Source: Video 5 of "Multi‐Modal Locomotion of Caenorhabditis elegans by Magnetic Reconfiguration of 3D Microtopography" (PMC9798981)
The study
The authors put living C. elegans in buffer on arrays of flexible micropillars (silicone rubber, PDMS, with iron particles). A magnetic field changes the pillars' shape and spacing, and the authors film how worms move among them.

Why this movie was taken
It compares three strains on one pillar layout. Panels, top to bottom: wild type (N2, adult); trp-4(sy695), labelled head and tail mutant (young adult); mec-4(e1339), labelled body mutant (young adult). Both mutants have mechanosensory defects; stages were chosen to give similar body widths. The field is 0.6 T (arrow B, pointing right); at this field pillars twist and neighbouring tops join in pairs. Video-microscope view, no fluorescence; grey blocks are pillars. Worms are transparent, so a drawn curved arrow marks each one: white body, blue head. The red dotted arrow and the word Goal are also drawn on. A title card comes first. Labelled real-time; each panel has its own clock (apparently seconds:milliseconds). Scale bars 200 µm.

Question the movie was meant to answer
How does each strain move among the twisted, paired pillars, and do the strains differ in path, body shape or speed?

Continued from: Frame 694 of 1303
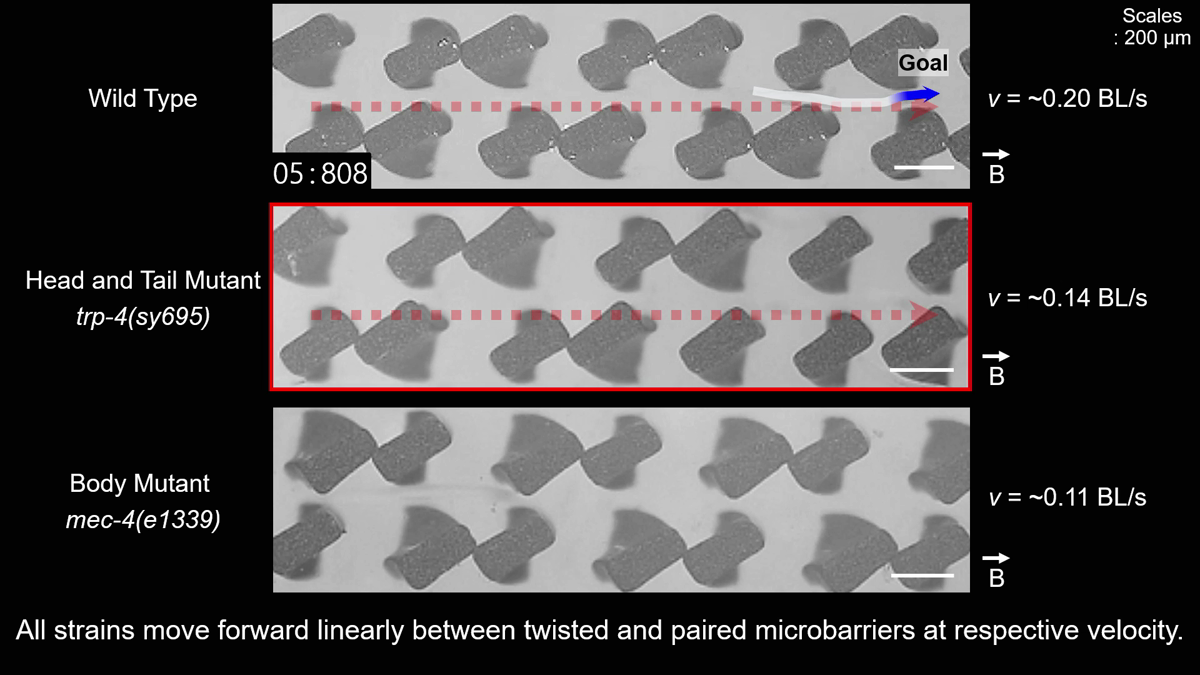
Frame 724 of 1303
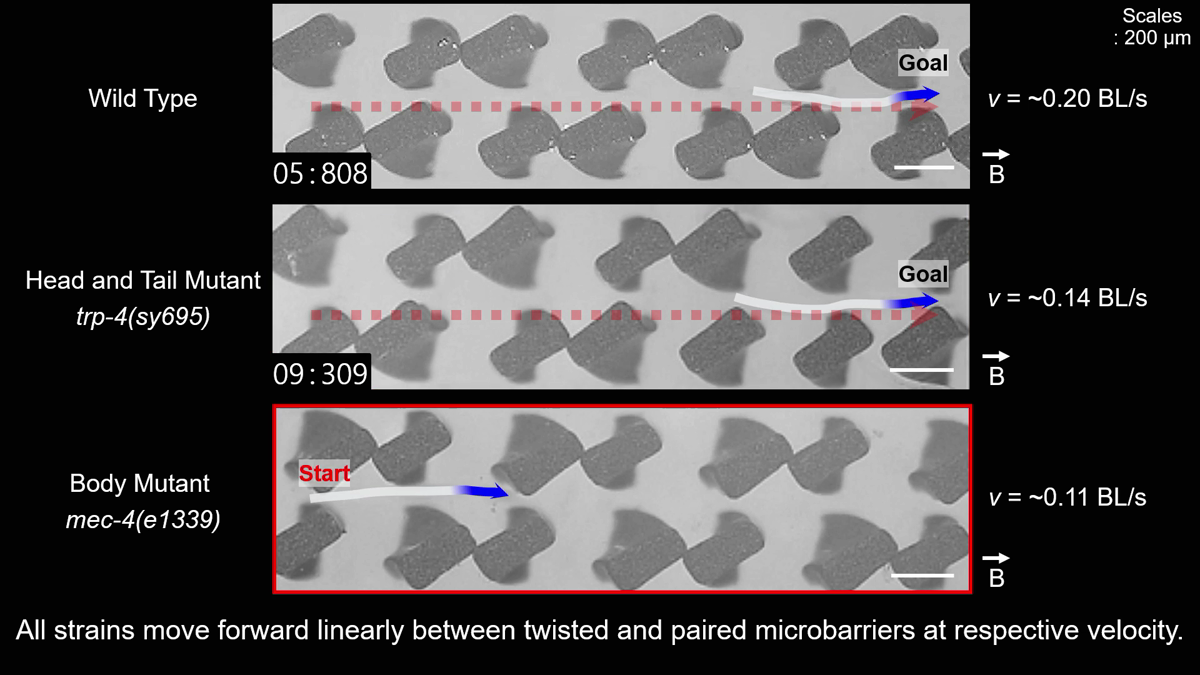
The trp-4 mutant has finished its run in the corridor, head toward the goal and trunk in a shallow sag over the unpaired pillars, much like wild type at its end. Losing TRP-4 therefore left directed forward movement intact here. Its clock stops at 9.309 s, against 5.808 s. Its head covered about 1.36 mm, the same distance as wild type, so it averaged 0.15 mm/s against 0.23 mm/s.

The slower pace lies in the beat and not in what each beat yields. Where its rhythm was regular it bent about every 0.75-0.8 s, against 0.46 s in wild type, yet both advance about 0.11 mm per beat. That points to weaker or less regular drive more than to poorer grip, though the younger stage and looser confinement could contribute. The printed body-length speed would fit if the true body is nearer 1 mm than the drawn one.

The mec-4 mutant is now marked at its start, confirming the faint shape suspected earlier. It lies almost straight, its head just short of the tip of the next pair. Its corridor is bordered by paired pillars throughout, closer to wild type's. It has not moved yet, so how missing gentle-touch input affects its movement remains unknown.

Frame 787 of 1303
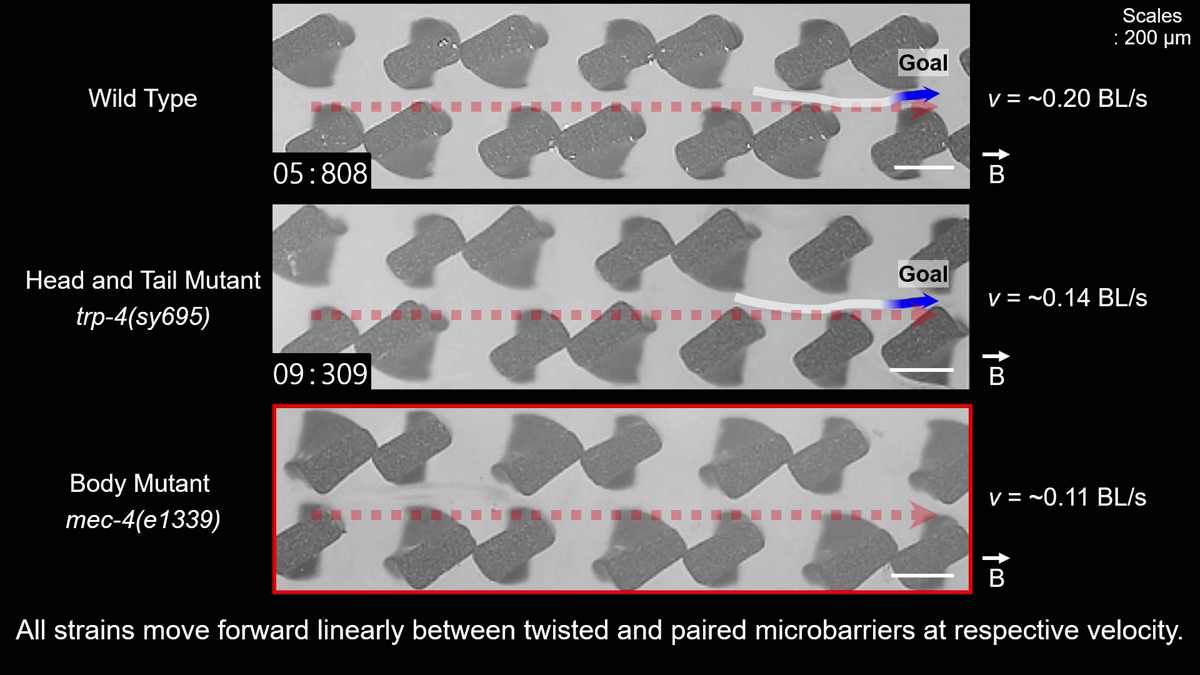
The mec-4 mutant has not advanced over this interval. With the drawn body removed, its faint outline lies in the same place and nearly straight posture. No clock is running, so this is probably a held image rather than a pause by the animal.

The outline shows what this worm has to push against. Its trunk forms a very low arch close beneath one row, while the opposite row's pillars rise toward it near mid-body, leaving a passage apparently little wider than the worm at that point. Its front end slopes down to just short of the next pair's tip. Body-wall muscle could therefore probably push off both rows even if the MEC-4-dependent touch neurons (ALM, AVM and PLM) respond poorly to contact. From other work, these neurons mainly trigger escape and modulate crawling rather than generate its rhythm, so forward movement is expected, but none is visible yet.

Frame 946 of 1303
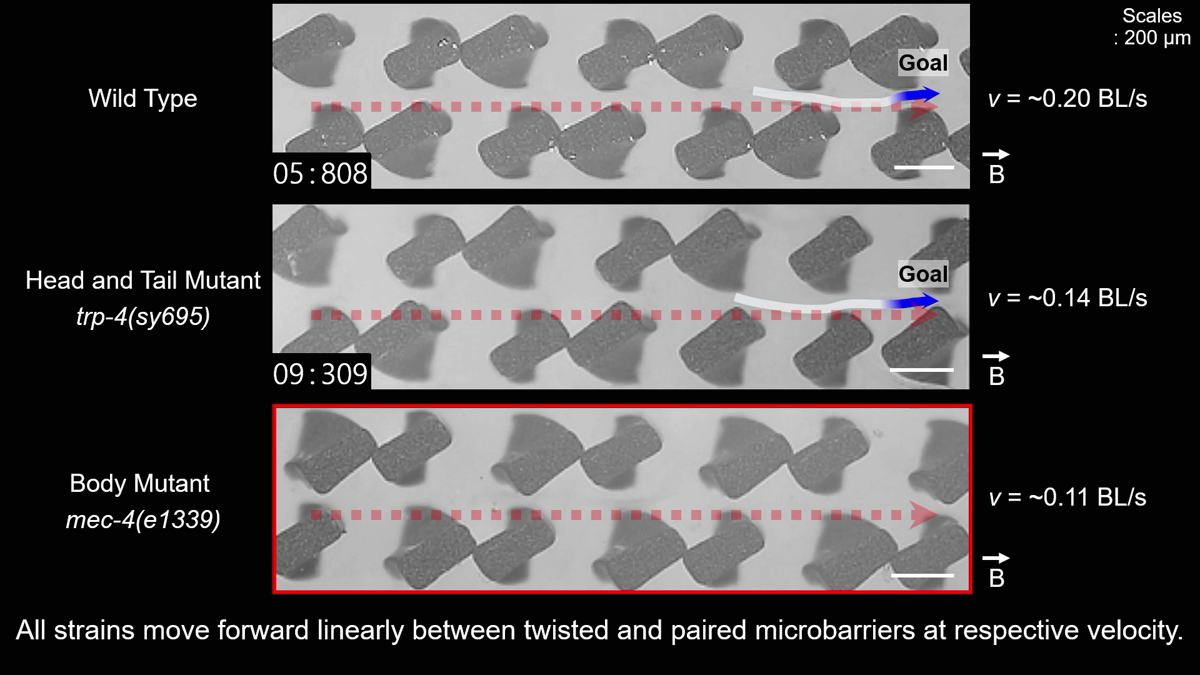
The mec-4 mutant is now moving forward, so its body-wall muscle still drives directed movement without working MEC-4 touch channels. It beats regularly, about once every 0.9 s (1.1-1.2 Hz), half the wild-type rate. For roughly the first 2 s its front stays at the tip of the second pillar pair while several low arches and sags pass without much advance. It then slides past, and the front gains about half a millimetre over the whole 5.3 s, near 0.1 mm/s.

Once through, its bends grow. The trunk makes a clear arch under the pair, and about once per beat the head swings up the flank of the pair's second pillar and toward the gap beyond it, then comes back. The body does not follow it and never reverses. Gentle-touch input therefore does not seem to be needed for the head to return from a pillar; the ordinary swing of the beat may be enough.

The changing depth suggests that the narrow tip limits bending, which recovers where there is room, though contact itself is not visible. Slower travel than the other two strains is already apparent, but the younger stage and this animal's slow passage at the tip could contribute.

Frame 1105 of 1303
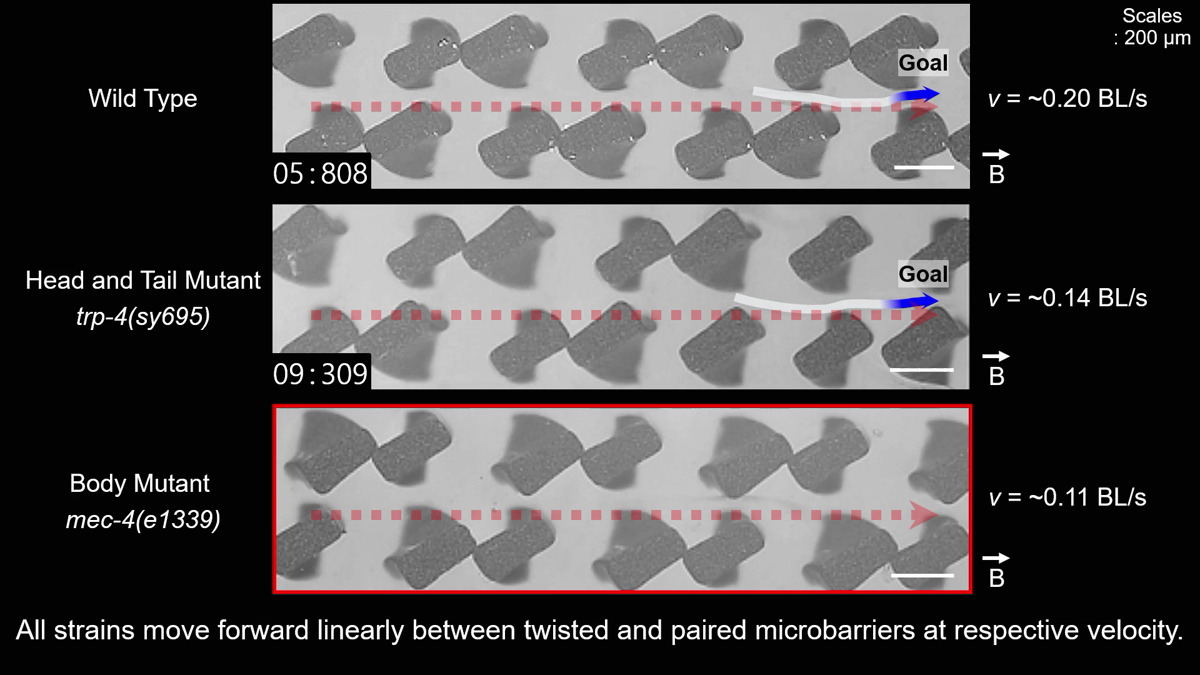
The mec-4 mutant keeps moving forward between the rows, so losing MEC-4 touch input has not interrupted the beat that drives it. The same sequence recurs about every 0.9 s: the head swings toward one row, the trunk arches behind it, and the body flattens again as the opposite muscle takes over. Early on the head rises along a pillar's end, then the front slopes back across the corridor. At the next pair's tip the front gains little for over a second while low arches continue behind it. Past that tip the head dips into the mouth of a gap in the opposite row, then swings up against the flank of the next pillar.

The front ends roughly half a millimetre farther on after 5.3 s, near 0.1 mm/s, as in the previous stretch. Advance is therefore slowed where pillar tips narrow the corridor, which fits walls that hold the head while the bends slip. The body lies close enough for contact, but shows no recoil, reversal or body turn into a gap.

The animal still has no finish mark, and its run has lasted clearly longer than wild type's. Its slow beat probably accounts for much of that, though its younger stage could contribute.

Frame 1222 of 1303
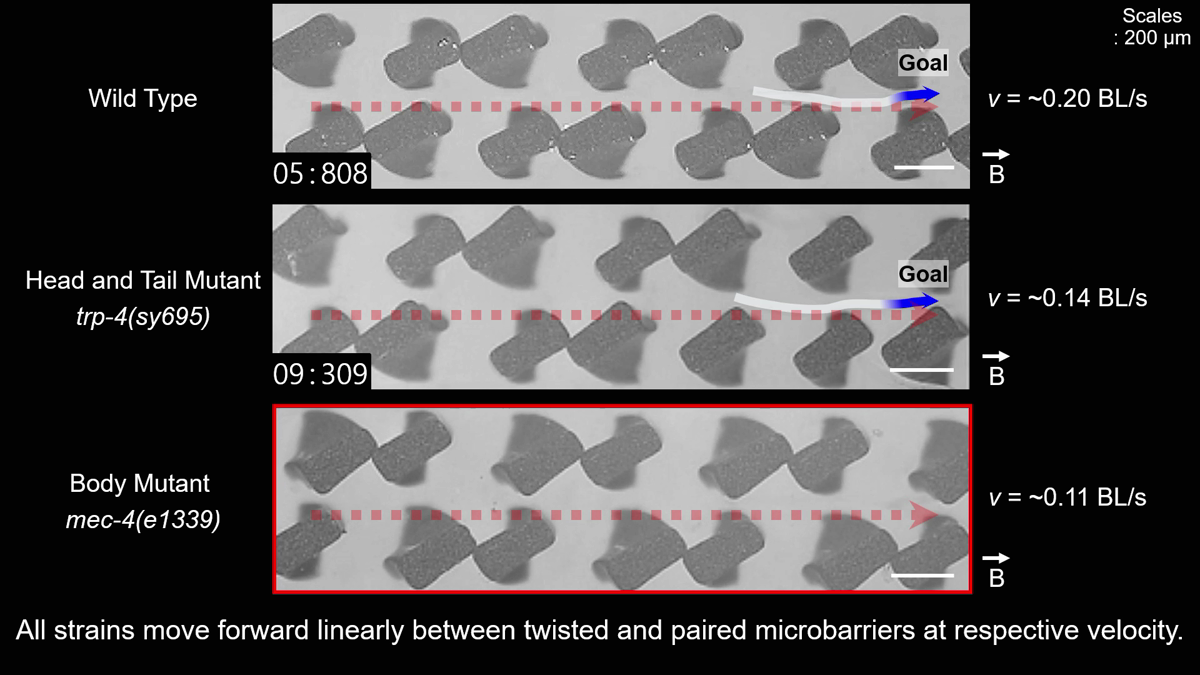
The mec-4 mutant carries its forward movement past the last complete pillar pair of one row toward the goal, still beating at a little over 1 Hz without MEC-4 touch input. Its head swings up beside that pair's second pillar, then dips into the mouth of a gap in the opposite row in the largest bend of this stretch, about 0.14 mm across. It then slides along the far side and lifts again past the end of the pair. Each swing comes back, and the body neither reverses nor follows the head into a gap.

The trunk arches first beneath the pair's first pillar and later beneath its second. Because several beats pass while the front gains only about 0.3 mm in 3.9 s, these are successive bends and not one arch carried forward. If the body followed its own track without slip, it would move on by about a whole bend with each beat, so most of each bend here slips. The visible trunk then flattens, and only a faint trace remains near the end of the route.

It has no finish mark yet, but at under 0.1 mm/s its run continues to be the slowest of the three.

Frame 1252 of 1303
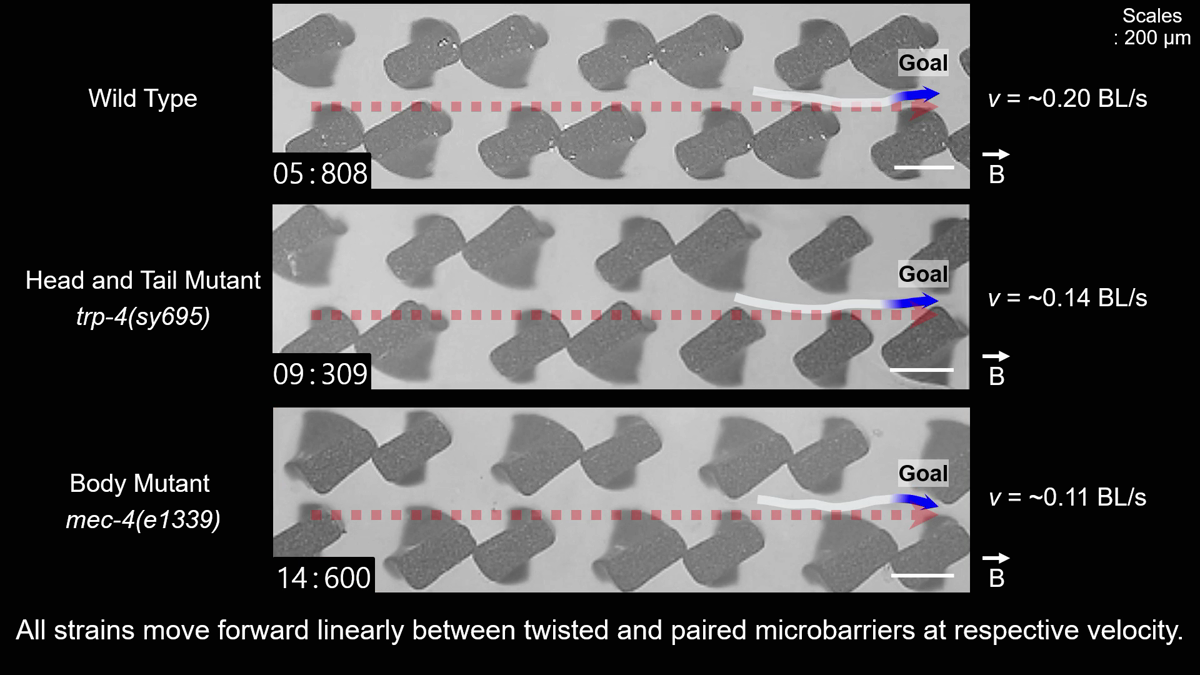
The mec-4 mutant has completed its run still between the rows, so all three strains moved forward along the corridor without a visible reversal or a body turn into a gap. Its final trunk is nearly straight with a weak ripple, and its head tilts toward the opposite side from the other two finishers. That probably marks a different phase of the bending cycle, not a different gait.

The clock stops at 14.600 s, against 5.808 s for wild type and 9.309 s for trp-4. Its head covered about 1.36 mm, as in the other two, so it averaged 0.09 mm/s. It beat at about 1.2 Hz, half the wild-type rate, and gained about 0.08 mm per beat against 0.11 mm, so both a slower rhythm and a poorer yield contribute.

Muscle rhythm plus confinement therefore seems enough for direction, while mechanosensation may set pace. In other work the same mec-4(e1339) allele moves normally on agar and in fluid but slowly among posts (PMC2430527), which the authors read as touch speeding up the beat. Another study finds mec-4 mutants lethargic on agar too (PMC13518797), so weaker general drive is also plausible. One animal per strain, the mutants' younger stage and unequal pillar pairing leave the cause open.

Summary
A worm moves by contracting dorsal and ventral body-wall muscle in alternation, sending bends from head to tail. Between pillar rows, the tips probably cap bend depth and give the bends something to push against, though no contact force is visible. Wild type started after a held image and beat about 2.2 times a second, a swimming-like rate, while advancing only about 0.11 mm per beat (frames 151–355; clock 5.808 s). The trp-4 mutant followed with a slower, less regular beat, large bends early and a roughly 2 s stall beside the last complete pair on one side (355–724; 9.309 s). The mec-4 mutant ran last, beating about 1.2 times a second with mostly shallower bends and slow passage at pillar tips (787–1252; 14.600 s). All three swung their heads against pillar flanks and into gap mouths and came back. No body reversed or turned into a gap. Forward movement therefore persisted without TRP-4 or MEC-4. In other work, these channels serve texture and stretch sensing and gentle touch, respectively (PMC4281349); here they may influence pace, but that is an inference.

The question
The movie answers this partly. Path is the clearest result: all three animals stayed between the rows and finished near their goals (frames 355, 724, 1252). Speed order is supported by the clocks. Each head covered about 1.36 mm, giving 0.23, 0.15 and 0.09 mm/s for wild type, trp-4 and mec-4. Beat rate follows much of that order, at about 2.2, 1.3 and 1.2 Hz. Body shape differs less than expected: the largest bends span about 0.18 mm in wild type and 0.19 mm in trp-4, so trp-4 is not visibly deeper, and about 0.14 mm in mec-4. With one animal per strain, younger mutants and unpaired pillars in the trp-4 panel, the differences cannot be assigned to the mutations. Pillar layout alone can change pace: in the study's upright-pillar movie the printed speeds are 0.14 body lengths per second in a narrow path and 0.26 in a wide one.

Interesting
1. The trp-4 worm seems slower because it beats less often, while the mec-4 worm also gains less per beat (about 0.08 against 0.11 mm; moderate confidence for beat rate, low for cause). The same mec-4 allele is slow among posts but normal on agar and in fluid in other work (PMC2430527), although another study finds mec-4 mutants lethargic on agar (PMC13518797). The clocks differ more than the printed body-length speeds, which shorter mutant bodies could explain because the paths were equal. Measure body length, beat rate and advance per beat in stage-matched animals, with and without pillars.

2. Advance stalled at particular places while the beat went on: trp-4 beside the last complete pair (frames 553–613) and mec-4 at pillar tips (796–862). Some of the speed difference may therefore be time spent held or slipping at narrow points (moderate confidence). Vary tip spacing for all strains and score dwell time at each tip.

3. A second worm sat across a gap in the wild-type panel until about frame 265, and in the companion movie at the same field a worm's marked route crosses several rows. The rows are therefore passable, so staying in the corridor depends on behaviour, body width or entry angle and not on walls alone (moderate confidence). The head's regular return from gaps in all three strains suggests that the beat itself may keep the worm on course. Score gap entry against width and approach angle in many animals.

